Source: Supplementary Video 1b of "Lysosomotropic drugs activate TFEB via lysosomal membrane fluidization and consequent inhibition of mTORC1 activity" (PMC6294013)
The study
The authors treat human cancer cell lines with lysosomotropic drugs, which are hydrophobic weak bases that accumulate in acidic lysosomes. They test how these drugs affect the lysosomal membrane, the kinase complex mTORC1, calcium and the calcium-dependent phosphatase calcineurin, and the location of TFEB.

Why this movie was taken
It is one of five calcium recordings (1a-e), made with or without drug, some after pre-treatment with the calcium chelator BAPTA-AM. Here live U2OS human osteosarcoma cells were loaded with the dye Fluo-8-AM (3 µg/ml, 30 min), washed, and filmed with siramesine (10 µM), without BAPTA-AM. Single greyscale panel from an InCell Analyzer fluorescence microscope; brighter means more calcium. The printed clock runs from 00:00 to 15:00, taken as min:s. The legend says one image every 30 s, but the file has 46 frames, which would be about 20 s apart. No scale is given.

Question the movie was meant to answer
Does the calcium signal in the cells change during 15 min with siramesine, and if so, when, in which cells and how?

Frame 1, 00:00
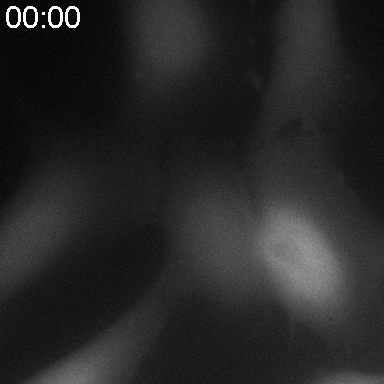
These U2OS cells keep cytosolic calcium near 100 nM, as most resting mammalian cells do, by pumping it out across the plasma membrane and into the ER, while lysosomes hold a smaller store. Fluo-8-AM crosses the membrane, esterases trap it inside, and it brightens when it binds calcium. Siramesine, a hydrophobic weak base, should become protonated and trapped in acidic lysosomes. The experiment asks whether that stress raises cytosolic calcium, which could activate calcineurin; in other work, calcineurin dephosphorylates TFEB and lets it enter the nucleus. A rise alone would not identify its source, since lysosomes, ER and entry from outside could all contribute.

At the clock's zero, most cells look to be at rest: they give a low, diffuse signal with no local hot spots or obvious calcium wave. A compact, oval cell is clearly brighter than the neighbour it touches, and a lower elongated cell and one at the field's edge are also bright. They may have higher calcium, but Fluo-8 is a single-wavelength dye, so heavier dye loading or a thicker, rounder cell body would look the same. Small dark patches lie between the compact cell and the dim cell above it; dye-excluding vesicles or gaps at a cell border would both fit. Each cell's own starting brightness is therefore the baseline to compare against.

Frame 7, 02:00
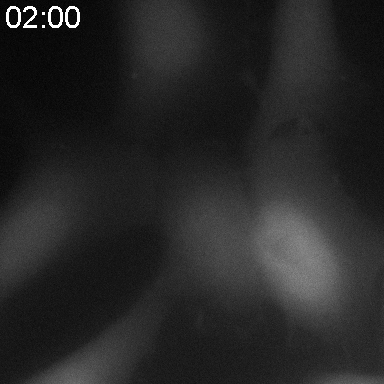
The U2OS cells show no calcium rise two minutes into siramesine: none has brightened clearly above its own baseline, and no wave or lasting hot spot has appeared. The drug has therefore not triggered the prompt, cell-wide rise that agonists acting through IP3 receptors typically produce within seconds. It may still be accumulating in lysosomes, or any calcium it has released may be small enough for the ER and plasma-membrane pumps to clear. Brief spikes could fall between images 20 s apart, and release around single lysosomes would be lost in this blurred signal.

The three cells that started bright fade steadily, while the dim cells hold almost level. The lower elongated cell has lost about 15% of its signal above background, more than the compact cell's roughly 9%. Uniform bleaching should cost every cell a similar fraction, so it cannot explain this alone. Dye leaking from heavily loaded cells, flattening, or calcium settling from a raised start would each fit better.

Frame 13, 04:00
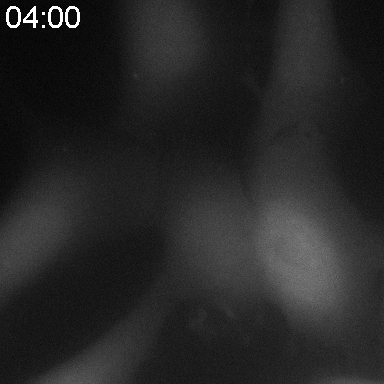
The U2OS cells still show no clear calcium rise four minutes into siramesine: no cell jumps, and no wave crosses between touching cells. The other elongated cell, on the far side of the central one, is a few per cent brighter, too little to call a response. If calcium is leaking from drug-loaded lysosomes, the leak is probably still small enough for pumps and calcium-binding proteins to hold the bulk cytosol nearly steady.

The compact cell has now lost about 17% of its starting signal and the lower elongated cell about 30%, while the dimmer cells have changed by only a few per cent. The loss is therefore cell-specific. Falling calcium, dye leakage or flattening remain possible, with bleaching at most a part.

Beside the central cell, a few faint curved or ring-like structures become clearer. They could be membrane folds, small blebs or dye-containing vesicles, perhaps an early drug effect. Small specks elsewhere also sharpen, so a focus shift may be revealing them. The dark patches above the compact cell now form a thin arc, which makes a fold or cell border more likely than vacuoles.

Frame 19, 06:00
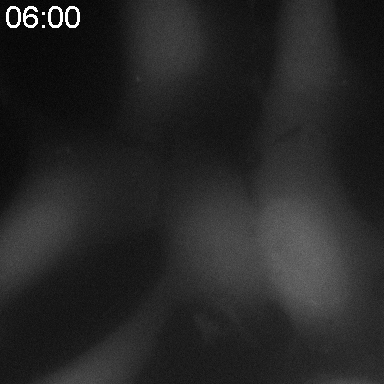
The U2OS cells still show no abrupt calcium rise six minutes into siramesine, and no wave passes between neighbours. The other elongated cell has crept roughly 7-11% above its start, and the cell above the compact one is back at baseline. A slow calcium leak could do this, but so could small changes in thickness or position.

The bright cells keep dimming and reach the steepest part of their loss: the compact cell is down by about 28% and the lower elongated cell by over 40%, while dim cells stay level or rise slightly. Bleaching alone is therefore insufficient. The compact cell's outline becomes slightly broader and softer, so it may be flattening, which would put less dye in the light path; dye leakage, falling calcium or a focus change could contribute.

The faint structures below the central cell change from curved forms into a small, wedge-like patch. This reshaping suits moving membrane ruffles or folds better than fixed vesicles, and nothing ties it to the drug.

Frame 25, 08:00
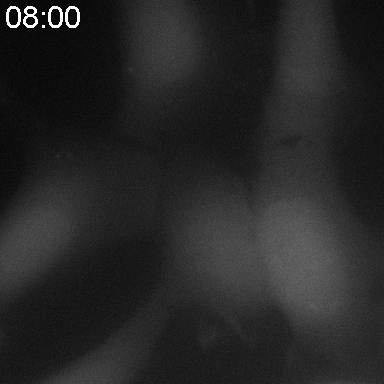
The U2OS cells still show no sudden calcium rise eight minutes into siramesine, but two now drift above their own baselines. The cell above the compact one is up by about 5-10% and the other elongated cell by about 12-19%. Such slow creep could be a calcium leak slightly outpacing the pumps, or thickening and movement of the cells. A sudden, large loss of calcium from lysosomes or ER is unlikely so far. In HeLa cells, other cationic amphiphilic drugs raised cytosolic calcium by 5 min [PMC9989825], so a small early rise would not be surprising.

The compact cell stops fading at about 06:40 and holds near 70% of its starting signal; the lower elongated cell levels off soon after at about half. Their diffuse signal gives no sign of acute injury. A loss that stops at different fractions in different cells suits settling calcium, or shape and dye changes that have finished, better than steady bleaching.

The thin dark arc gathers into a small, sharper patch, while nearby structures drift the same way. A moving fold or narrowing gap at a cell border would fit, but a dye-excluding vacuole is also possible, so swelling of a drug-loaded lysosome cannot be claimed. The wedge below the central cell also shifts and rounds slightly, consistent with mobile membrane.

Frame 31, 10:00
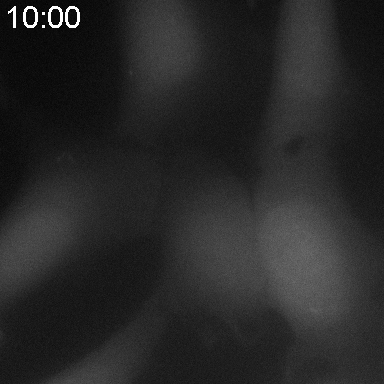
The cell above the compact one is now about 14-23% above its starting signal ten minutes into siramesine and has given a small, brief bump at 09:40. This could be the start of a calcium response, because the compact cell and the central cell do not share the bump. The change is still small enough for thickening or movement to explain much of it. No wave passes between neighbours.

The compact cell has stopped fading and brightens by a few per cent after 08:00, while the lower elongated cell stays level. Bleaching does not reverse, so the compact cell may be thickening again or gaining a little calcium; nothing here separates these.

The dark patch between the compact cell and the one above it becomes compact by about 09:00, then enlarges and rounds. This argues against a narrowing gap and makes a dye-excluding vacuole more plausible. Weak bases can swell lysosomes osmotically in other cells, but a single patch without a lysosomal marker cannot show that here; an opening gap or thinning cytoplasm would look similar. The folds below the central cell blur, probably from membrane movement or a small focus shift.

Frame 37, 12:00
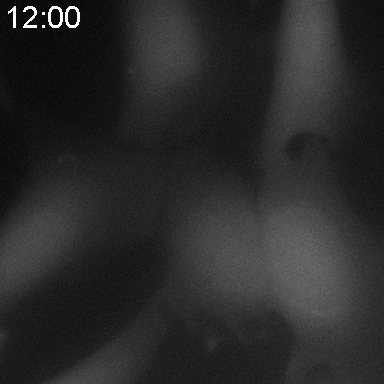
The cell above the compact one now gives the first strong candidate calcium rise, reaching about 55-60% above its start. It climbs in steps: one at 11:20 and another at 12:00 each add roughly a tenth within 20 s. Other cells change much less at those moments, so a shared change in illumination is unlikely. Stepwise gains suit small bursts of release or entry on top of a slow leak, but siramesine's role and the calcium source remain unknown.

The central cell also begins to brighten, by about a tenth since 11:00, while the compact cell gains a few per cent. A modest calcium rise may therefore not be confined to one cell.

The upper cell's border becomes better defined and the brightening is strongest away from the dark patch. Retraction that thickens the body could add to the slow part of the climb, though its body hardly narrows.

The dark patch widens into a sharp-edged arch, darkest on one side. This weakens the vacuole reading and favours a gap or thinned cytoplasm opening as the cell pulls back. Below the central cell, the earlier wedge condenses into a small, brighter round body, possibly a bleb or folded membrane.

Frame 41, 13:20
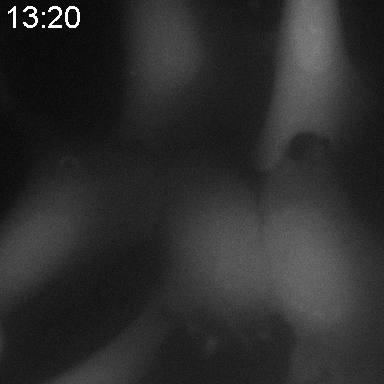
The cell above the compact one now shows a much stronger candidate calcium rise. Its signal increases by 13:00, then jumps by about a quarter within one 20 s interval, to more than twice its start, while its outline barely changes. Retraction and thickening should not brighten a cell this quickly without visible reshaping. A slow leak may have tipped into faster release or entry, perhaps through calcium-induced release from the ER, but the source is not visible.

The rise reaches the whole visible cell, including the foot beside the dark arch. It is strongest in a rounded upper region that is probably the nucleus, where calcium can enter through nuclear pores and Fluo-8 often looks brighter. The brightening stops at the arch and the end of the foot, so the arch probably marks this cell's margin rather than a vacuole.

The central cell keeps creeping up until 13:00, to about 20-25% above its start, but does not jump with the upper cell, and the compact cell stays almost level. The fast event is therefore confined to one cell. A drug effect is plausible, but one cell cannot establish it.

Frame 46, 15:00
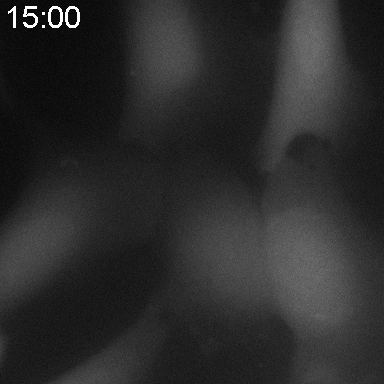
The U2OS cells now show calcium signals that rise and fall, in at least two cells and out of step. The cell above the compact one stays high through 13:40, loses about a fifth of its signal above background by 14:00, then rebounds at 14:40 almost to its peak and is still about twice its start at 15:00. Its outline barely changes, so pumps are probably returning calcium to the ER or out of the cell before another release or entry. Two peaks on a raised floor fit repeated release over a sustained leak, although 20 s sampling is too coarse to call them oscillations.

The central cell peaks at 13:40, then falls steadily to near its 10:00 level by 15:00. Its jump follows the upper cell's by 20 s, but it had been climbing since about 11:20, so a signal passed between them is not needed; the compact cell touching it shows no jump. The cell across the gap from the upper one takes a smaller step up at 14:00, while the other elongated cell dips from 13:40 and recovers by 15:00. These opposite changes argue against a shared change in illumination.

The strongest responses are therefore late, cell-specific and partly reversible. They fit a siramesine effect, but spontaneous spiking and the calcium source cannot be settled from this recording alone.

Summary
Resting U2OS cells keep cytosolic calcium low by pumping it into the ER and out of the cell. Siramesine should accumulate in acidic lysosomes, and the study asks whether this raises calcium, which could activate calcineurin and, through it, TFEB. Fluo-8 reports calcium here, but its signal also depends on dye amount and cell thickness.

Cells that started bright faded for the first 6-8 min, the compact cell by about 30% and the lower elongated cell by about half, while dim cells held level or crept upward. No cell jumped before 10:00. The cell above the compact one was about 14-23% above its start by then, climbed in steps at 11:20 and 12:00, and jumped at 13:20 to more than twice its start. It dropped by 14:00, rebounded at 14:40 and stayed high at 15:00. The central cell climbed from about 11:20, peaked at 13:40 and fell back by 15:00. Pumps probably cleared calcium between the peaks, but its source, whether lysosomes, ER or outside, was not visible.

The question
Partly answered. Calcium probably rises late and strongly in one cell, the one above the compact one, with a smaller, reversible rise in the central cell. The compact cell recovers by only a few per cent after its early fade. Other cells show slow creep or small steps that are hard to separate from shape and focus.

The fast jump and partial reversal fit calcium better than thickening, although reshaping may contribute to the slow climb. In the untreated companion recording, cells also fade or creep up by up to about 20%, but no cell body jumps by more than about 5% in 20 s. The two BAPTA-pretreated recordings likewise show no comparable late jump, while one cell in the chloroquine recording nearly doubles late. This supports a drug effect on the large rise, not on the slow drift, but a few cells per recording cannot give a response rate.

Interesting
The responding cell brightens slowly from about 06:00-08:00, before the dark patch at its margin enlarges after 09:00, and its large steps come once the arch has opened. Calcium might drive the contraction, or membrane tension might then open channels. An untreated cell also retracts a process and brightens slowly, without a jump, so retraction alone can account for slow brightening. A membrane marker with a ratiometric sensor, then mechanosensitive-channel block or calcium-free medium, would test this.

The source is open. In other cells, cationic amphiphilic drugs release lysosomal calcium through P2RX4 [PMC9989825], whereas several weak bases release ER calcium by raising cytosolic pH [PMC6382017]. Emptying the ER first, or removing P2RX4, should separate these.

The bright cells fade while dim ones do not, which uniform bleaching cannot explain. Some untreated cells fade too, so recovery from washing, dye loss or flattening is more likely than siramesine. Ratiometric imaging with vehicle and dye-leak controls would separate these.

The central cell's peak follows its neighbour's jump by 20 s, but its climb began earlier, so coupling through ATP or gap junctions has low support. Faster imaging of many neighbouring pairs, with apyrase or gap-junction blockers, would test it.

